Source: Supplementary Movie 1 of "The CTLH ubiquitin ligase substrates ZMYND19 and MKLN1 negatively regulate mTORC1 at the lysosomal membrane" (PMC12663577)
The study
The authors work with YCCEL1, a human Epstein-Barr virus-positive gastric carcinoma cell line, and ask how CTLH, a multi-subunit E3 ubiquitin ligase, relates to PI3K/mTORC1 growth signalling. MAEA is a RING-domain catalytic subunit of CTLH.

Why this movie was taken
MTORC1 is regulated at the outer surface of lysosomes, so the authors looked at where CTLH is in living cells, using tagged MAEA as the readout. YCCEL1 cells were transfected with MAEA-GFP (green), which is overexpressed, and imaged 24 h later after 30 min in 0.5 µM LysoTracker Red (red/orange), which marks lysosomes. No drug treatment is mentioned. Single merged panel, Zeiss LSM 800 confocal, 512 by 512 pixels, 113 frames. The methods give a frame time of 1.86 s; the related figure analyses a timecourse of about 8 min, so the exact interval between movie frames is uncertain. No clock or scale bar is visible in the frames supplied.

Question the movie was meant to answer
Where in the cell is MAEA-GFP, and how does its position relate to that of lysosomes over time?

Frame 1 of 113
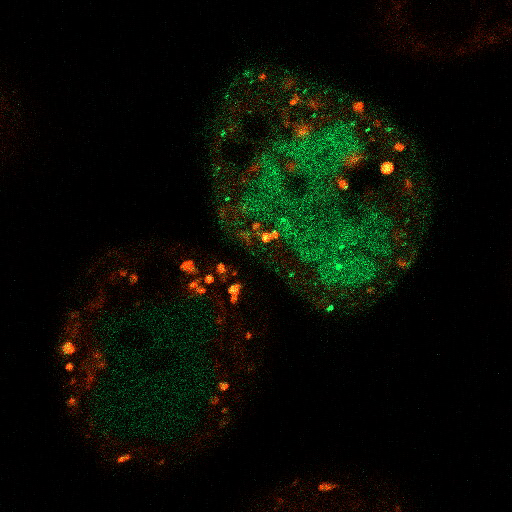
CTLH is a large ubiquitin ligase whose catalytic RING core pairs MAEA with an RMND5 protein, and in other human cells it occupies both nucleus and cytoplasm. mTORC1 switches on elsewhere, at the lysosome's outer face, where Rag GTPases recruit it when amino acids are plentiful and Rheb, downstream of PI3K, activates it. The movie asks whether MAEA-GFP visits that surface. LysoTracker accumulates in the acidic lumen, so surface-bound MAEA should sit beside or around its signal.

At the start, most MAEA-GFP is nuclear in both transfected cells, diffuse through the nucleoplasm and weaker in dark patches that are probably nucleoli. The upper cell expresses far more; its irregularly indented nucleus contains a few brighter foci, and its cytoplasm holds a dilute pool plus small puncta, many near the cell edge. The weaker expresser shows no obvious cytoplasmic puncta, so these may depend on expression level, and overexpression could promote assemblies. Lysosomes are acidified in both cells, scattered in the upper one and partly clustered near the contact in the lower one.

Most MAEA puncta stand apart from lysosomes, but one small spot touches a lysosome lying in a nuclear indentation. Yellowish lysosomes alone do not prove overlap, because they also occur in the cell with little cytoplasmic MAEA. A single frame cannot separate attachment from chance proximity.

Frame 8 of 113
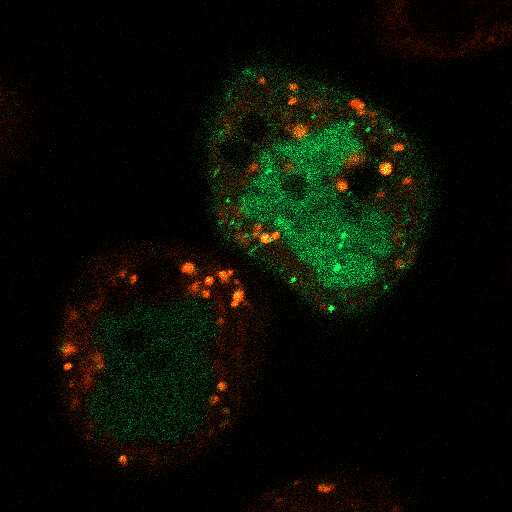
MAEA puncta and lysosomes are moving largely independently in the high expresser. Several MAEA puncta shift or leave the optical plane within a few frames, while others, such as the bright one at the cell's lower margin, barely move. A faint LysoTracker body lies beside that bright punctum for a few frames, so even a stationary punctum can gain a brief neighbour. The lysosomes beside the nucleus, including the trio facing the neighbouring cell, mostly jiggle in place, probably tethered or between motor-driven runs.

The small MAEA spot at the lysosome in the nuclear indentation stays on the same side of its rim through most of these frames, dimming in some and standing just clear of the lysosome in the last. A gap in a single frame does not show release, so this may be a loose attachment or two bodies sharing a narrow pocket. A dim MAEA coat on lysosomes would be hard to detect here.

Foci over the nucleus also move: two in its lower half draw close together and another appears near its margin. They may be mobile nuclear assemblies, or cytoplasmic puncta in folds above or below the nucleus. The bulk nuclear pool is unchanged, and the weak expresser still shows no clear puncta.

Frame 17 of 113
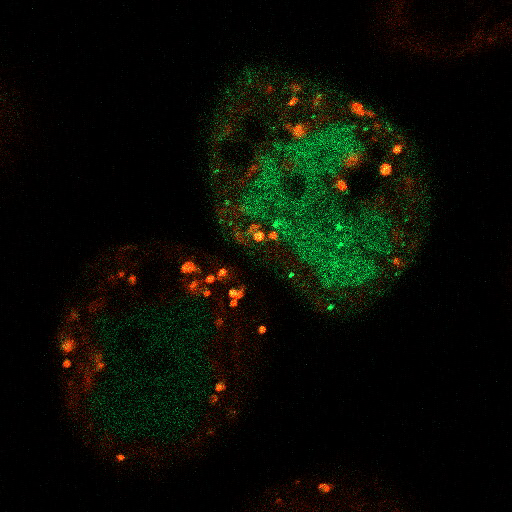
One MAEA punctum is keeping company with a lysosome. The small spot beside the lysosome in the nuclear indentation sits at the same side of its rim through this interval, varying in brightness and distance but not leaving. It may be tethered there, or both may be confined in the narrow pocket, since the lysosome itself hardly moves. Elsewhere, MAEA puncta at the cell's lower margin also hold position with no clear lysosome alongside, so stable position does not require lysosomal docking.

Of the three foci over the lower nucleus, the largest disappears partway through while the other two separate. Loss from the optical plane is more likely than disassembly, and their nuclear location remains unproven.

In the weak expresser, a lysosome comes into view and shifts a short way toward the cell margin, and the cluster near the contact rearranges. Lysosomes therefore remain mobile without visible MAEA puncta. The bulk nuclear pool holds steady.

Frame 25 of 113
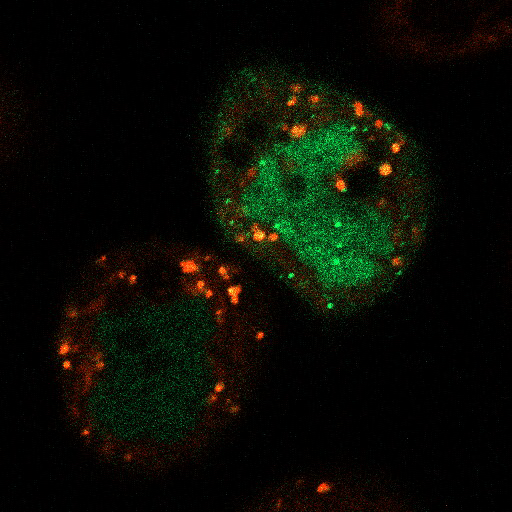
The MAEA punctum in the nuclear indentation is proving a lasting neighbour of its lysosome. It is bright from the start of this interval, close against the same side of the rim in frame after frame, while the lysosome only jiggles. Tethering now looks more plausible than a passing encounter, but a shared narrow pocket could still hold both, and neither has travelled far enough to show that they move as a unit.

Over the lower nucleus, a bright focus appears near where the largest one was lost and then persists. This supports, without proving, my view that the earlier loss was movement out of the optical plane. Another focus emerges at the nuclear margin away from lysosomes.

Near the upper cell edge, a lysosome becomes distinct close to several MAEA puncta, but crowding there makes chance proximity likely. In the weak expresser, lysosomes still regroup and drift without visible MAEA puncta. MAEA's main pool remains nuclear.

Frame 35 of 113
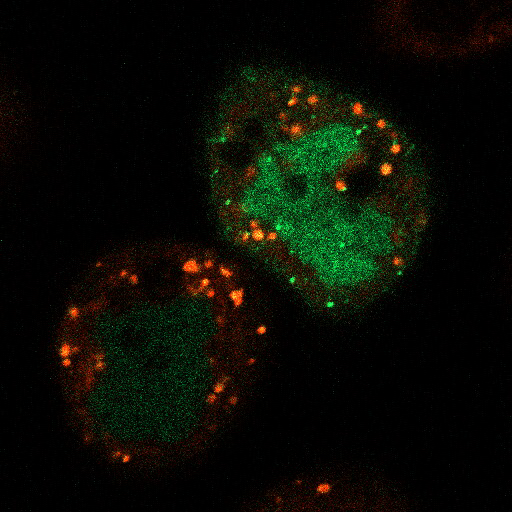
The MAEA punctum in the nuclear indentation keeps its place at the lysosome's lower rim, so the pair has now outlasted many changes around it. That further favours tethering, although the lysosome still has not travelled far enough to test whether both move together.

Other contacts look more fluid. Near the upper right edge, MAEA puncta rearrange until one abuts a lysosome, and another lies among the lysosomes facing the neighbouring cell, where an extra small lysosome becomes distinct. These could be docking events, but crowding and limited resolution make chance contact equally plausible.

Over the lower nucleus, the lowest focus disappears first and the upper one later, while the middle one remains faintly visible. Staggered loss argues against a whole-cell focus shift and suggests that the foci move or dissolve individually. The two lower-margin puncta barely move without lysosomes. The weak expresser's lysosomes still regroup without visible MAEA puncta, and both nuclear pools look unchanged.

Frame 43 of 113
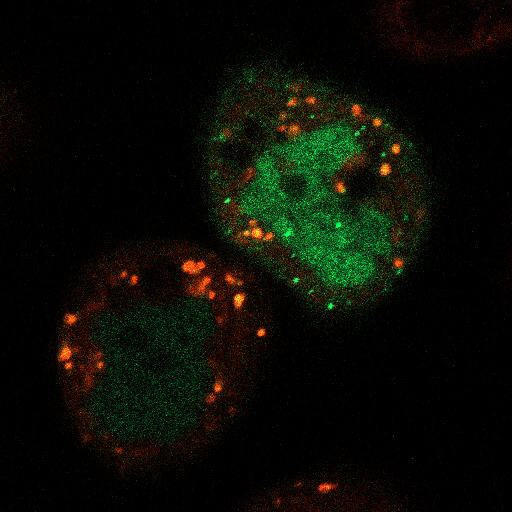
MAEA's contacts with lysosomes now differ clearly in how long they last. Near the upper right edge, the lysosome that had a MAEA punctum against it draws away while the punctum fades where it was, so the contact I flagged as possible docking looks transient. The spot that ends up between two other lysosomes is a different assembly, because a punctum was still visible beside each lysosome just before. The spot in the nuclear indentation, by contrast, stays at its lysosome's lower rim in every frame. At the lower right edge, another MAEA punctum stays just below a lysosome, ending very close to it. Both lasting pairs fit local tethering, but also confinement, since neither has travelled far.

Over the nucleus, the surviving middle focus gives way to a brighter one higher up, with two briefly visible, so a move and a replacement cannot be told apart. The focus at the nuclear margin brightens and drifts away from the lysosome trio, so its changes are not tied to lysosomal contact. In the weak expresser, two lysosomes come to abut; nothing shows fusion. Both diffuse nuclear pools persist.

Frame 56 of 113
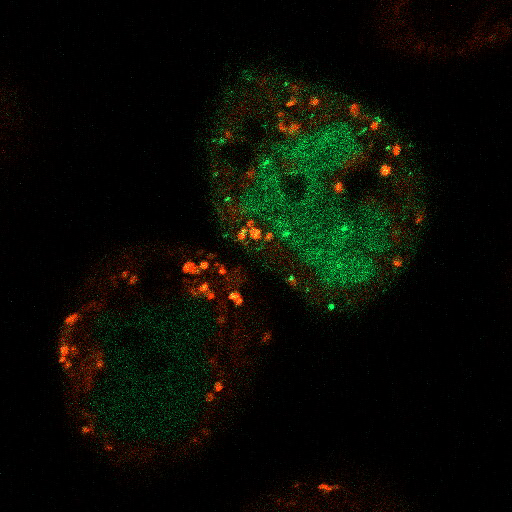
MAEA-lysosome pairings turn over again, including the one I thought most durable. The punctum in the nuclear indentation stays at its lysosome's rim through most of the interval but is no longer distinct at the end, while the lysosome stays put. Detachment, dimming or a slight move out of plane could all explain this, so the case for lasting tethering weakens. At the lower right edge, the punctum just below a lysosome also goes from view, leaving that lysosome alone.

Meanwhile, contacts form elsewhere. Near the upper right edge, MAEA puncta end up against two lysosomes, and one also sits on the leftmost lysosome of the cluster facing the neighbour. At the lower margin, a faint LysoTracker signal first overlaps a punctum that had held position, then strengthens as the punctum shifts to its rim. The lysosome probably arrived or rose into the plane here, and MAEA stayed with it while being displaced; the brighter punctum nearby still has none. Repeated, separable contacts fit brief docking, but crowding could produce them too.

Over the nucleus, two foci persist while a third comes and goes near its upper left margin. In the weak expresser, the lysosomes near the contact spread apart without visible MAEA puncta.

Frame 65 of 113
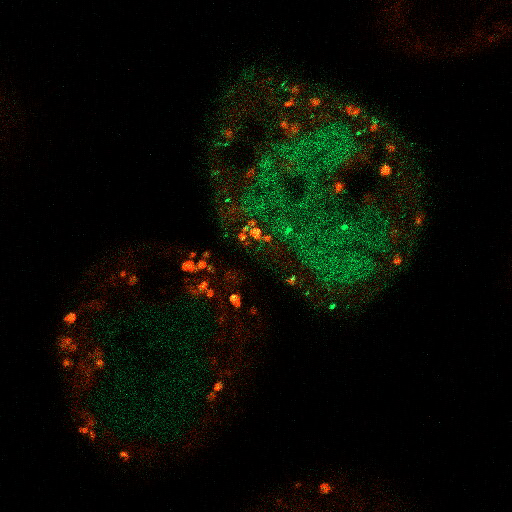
Lysosomes are being transported over distance in the weak expresser, without visible MAEA puncta. One hardly moves at the margin facing away from the nucleus, makes a large step, then advances in smaller steps toward the lysosome cluster near the contact. This persistent direction after a pause fits motor-driven transport along microtubules, though neither tracks nor motors are labelled. Its path runs around the cell's periphery rather than toward the nucleus, so it does not tell us which motor is pulling. Another lysosome shifts quickly along the lower margin and then slows, and the group at the far side of the cell spreads apart.

In the high expresser, contacts diverge further. Near the upper right edge, one lysosome loses its obvious MAEA neighbour while another still has a punctum at its rim. The newer pair at the lower margin also persists, the punctum riding at the rim, so some contacts outlast others. The lysosome in the nuclear indentation remains in place with only a dim MAEA signal at the same rim, much weaker than before. A shrinking assembly or one slipping out of plane would explain that as well as gradual release. Two foci over the nucleus persist, the upper left one is gone, and the diffuse nuclear pools hold steady.

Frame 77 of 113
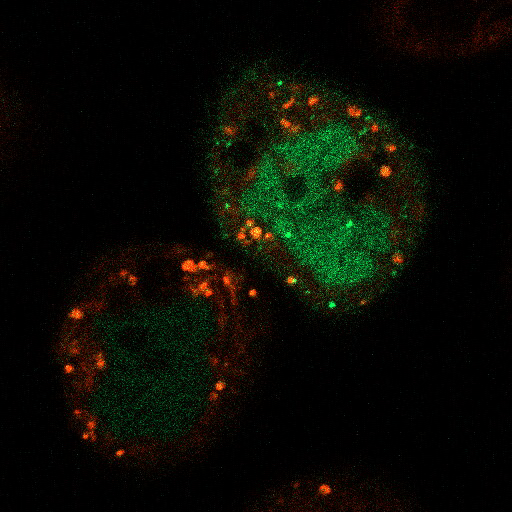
A lysosomal structure near the contact in the weak expresser pulls apart as one part moves off. It starts compact, stretches, then resolves into a round body that travels toward the contact side of the lysosome cluster and a thinner, elongated part trailing behind. This could be tubulation or fission, or simply two touching lysosomes separating; LysoTracker marks only the acidic lumen and cannot show whether their membranes were continuous. The lysosome that had been advancing around the periphery runs on past this structure, then turns and slips part of the way back. Such reversals are expected of lysosomes, which carry both kinesin and dynein through shared adaptors (PMC9452499), although the motors are not visible here. Visible MAEA puncta are again not needed for this traffic.

In the high expresser, the newer pair at the lower margin persists, with the MAEA punctum shifting around the lysosome's rim, consistent with loose association or confinement. Near the upper right edge, a punctum that sat at a lysosome's rim, or a replacement, ends up between two lysosomes. At the lysosome in the nuclear indentation, the last dim MAEA signal at the rim is lost, weakening the case for permanent tethering. Two foci over the nucleus drift slightly in different directions, while the diffuse nuclear pools hold steady.

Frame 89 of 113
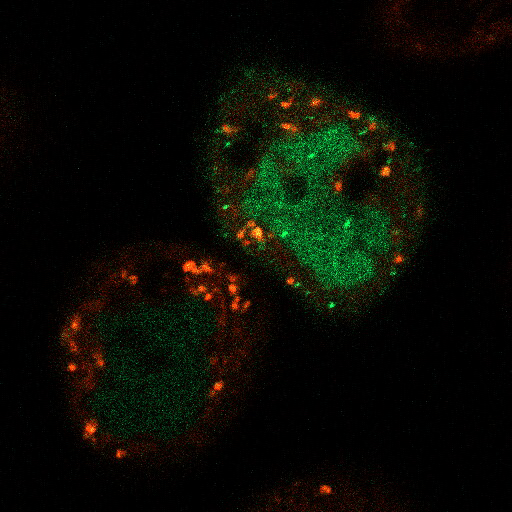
A MAEA punctum appears to pass from one lysosome to another in the high expresser. Near the upper right edge it overlaps a lysosome strongly for several frames, slides to that lysosome's inner side, fades, and is then seen in the gap beside the bright lysosome next to the dark compartment. It is lost to view briefly, so this is probably rather than certainly one assembly, but a mobile body that pauses at successive lysosomes fits better than a fixed resident. At the lower margin, the MAEA punctum that overlapped the lysosome's rim ends up slightly apart, favouring loose or intermittent association. The brighter punctum nearby remains stationary without a lysosome, and the lysosome in the nuclear indentation still lacks a distinct partner.

In the weak expresser's cytoplasm farthest from the neighbour, several small lysosomes draw together within a few frames into one compact, brighter cluster that then stays put. This fits convergence along microtubules followed by tethering or fusion, which LysoTracker cannot tell apart at this resolution. Near the contact, the outlying lysosome is lost from its place and a similar one soon sits at the end of a short chain beside the cluster, so it may have joined it. None of this involves visible MAEA puncta.

The two lower foci over the nucleus barely shift while another appears in its upper part. MAEA remains mainly nuclear.

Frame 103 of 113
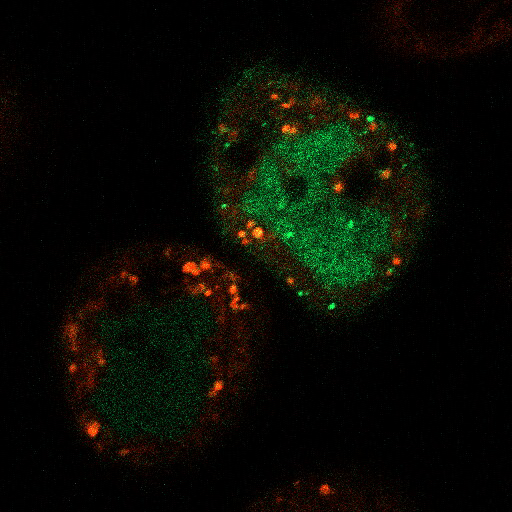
The lower-margin MAEA-lysosome pair has now come apart, so that contact was not permanent. The MAEA punctum moves away from the lysosome's rim in small steps along the cell margin until it lies beside a fainter MAEA punctum that was already there. Both puncta are visible at once as it approaches, so this is real displacement and not one spot fading while another appears. The lysosome stays put, so MAEA moved and its partner did not, as expected of release from a loose contact or drift of a neighbour never bound.

Near the upper right edge the opposite happens. The punctum that had reached the lysosome beside the dark compartment touches it, shifts around its rim and then stays, fading but still detectable. That lysosome's LysoTracker signal falls by roughly a third at the same time, more likely because it moves partly out of plane than because it loses acidity. Close by, a small punctum beside two other lysosomes brightens abruptly, by merging with neighbours or entering the plane; rapid new assembly is less likely. The lysosome in the nuclear indentation has no distinct partner.

Over the nucleus, the upper focus was short-lived, while the lower two persist. In the weak expresser, the compact cluster far from the neighbour endures, supporting tethering or fusion, while a lower-margin lysosome fades, probably leaving the plane. MAEA remains mainly nuclear.

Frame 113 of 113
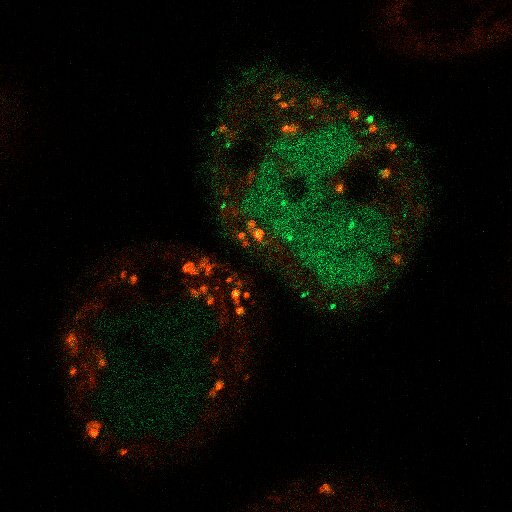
The lysosome of the former lower-margin pair has now gone from view while its MAEA punctum remains. It disappears within a few frames, probably by leaving the optical plane, and the punctum closes on the fainter MAEA punctum beside it until the two look like one elongated body. That could be coalescence or simple crowding below the resolution limit, and it shows that MAEA assemblies can hold position without a lysosome. Near the upper right edge, by contrast, the bright MAEA punctum stays close to the same two lysosomes throughout, and the punctum on the lysosome beside the dark compartment also keeps its place. Brief random passage explains these less well, though all parties are nearly stationary and could simply be confined together. At the lysosome in the nuclear indentation, a small MAEA signal reappears, now overlying the lysosome rather than beside it. It is dim, so return of the earlier partner is only one possibility.

Two foci over the nucleus persist, and a third flickers higher up. In the weak expresser, the chain beside the contact separates into several rounder lysosomes, so its members were not permanently joined, and the faded lower-margin lysosome brightens again, which fits movement through the plane.

Overall, MAEA-GFP stays mostly nuclear, with a minority in puncta that meet lysosomes intermittently. Whether those meetings are functional docking, the movie cannot tell.

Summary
CTLH's MAEA subunit divides mainly between a large nuclear pool and a smaller cytoplasmic one, while lysosomes, where mTORC1 is activated, travel through the cytoplasm. Throughout the movie (about 3.5 min at 1.86 s per frame, or about 8 min by the figure), MAEA-GFP stays mostly nuclear in both transfected cells; its slow, smooth 12–17% decline in both nuclei fits bleaching better than export. Only the high expresser shows obvious cytoplasmic puncta. One punctum sits at the rim of a lysosome in the nuclear indentation almost continuously to frame 55 (about 1.7–4 min), lingers dimly to about frame 71, and a weak signal returns over that lysosome at the end. By frame 56 another pair has formed at the lower margin. Its punctum shifts around the rim, then leaves from about frame 86 and joins a fainter punctum farther along the margin. Near the upper right edge, a punctum appears to pass from one lysosome to another (frames 84–91) and then stays there. Lysosomes in the weak expresser move, reverse and regroup without visible MAEA puncta.

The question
The movie answers this partly. It clearly shows that MAEA-GFP is mainly nuclear, with a dilute cytoplasmic pool and a minority in puncta (frames 1–113). In HeLa cells too, tagged MAEA was almost wholly nuclear, more so than several other CTLH subunits (PMC6614414), so MAEA alone may not report every CTLH assembly. Most puncta stand apart from lysosomes. Some touch or adjoin them, as in the nuclear indentation (frames 1–55), at the lower margin (56–86) and near the upper right edge (84–113). These pairings change over time, some lasting half the movie, but no pair travels together far enough to demonstrate attachment. Crowding, confinement and movement out of the optical plane remain alternatives. Puncta come from one overexpressing cell, and a dim MAEA coat could be missed. The movie cannot show docking, ligase activity or effects on mTORC1.

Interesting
1. MAEA puncta and foci over the nucleus appear only in the high expresser. Some puncta at the cell edge stay put without lysosomes, whereas another moves between two. They could be concentration-driven assemblies or CTLH bound to another structure. The difference between the cells is clear, but rests on one cell of each kind. Endogenous tagging, a GFP-only control, z-stacks and RMND5A co-labelling would test this.

2. Dark, rounded compartments in the high expresser exclude both MAEA and LysoTracker, and one fills the nuclear indentation throughout. They could be non-acidic vacuoles, mucin stores or lipid droplets that deform the nucleus. Their persistence is clear, their identity a guess. Neutral-lipid, mucin and endosomal markers with a nuclear-envelope label would help.

3. Small lysosomes in the weak expresser, separate at frame 77, form one compact body by about frame 89 that lasts to the end. Fusion or tight clustering could explain it; I am confident of the gathering, not of fusion. LAMP1 labelling, super-resolution imaging and lumenal content-mixing would distinguish them, and comparing untransfected with MAEA-depleted cells would show whether CTLH matters.

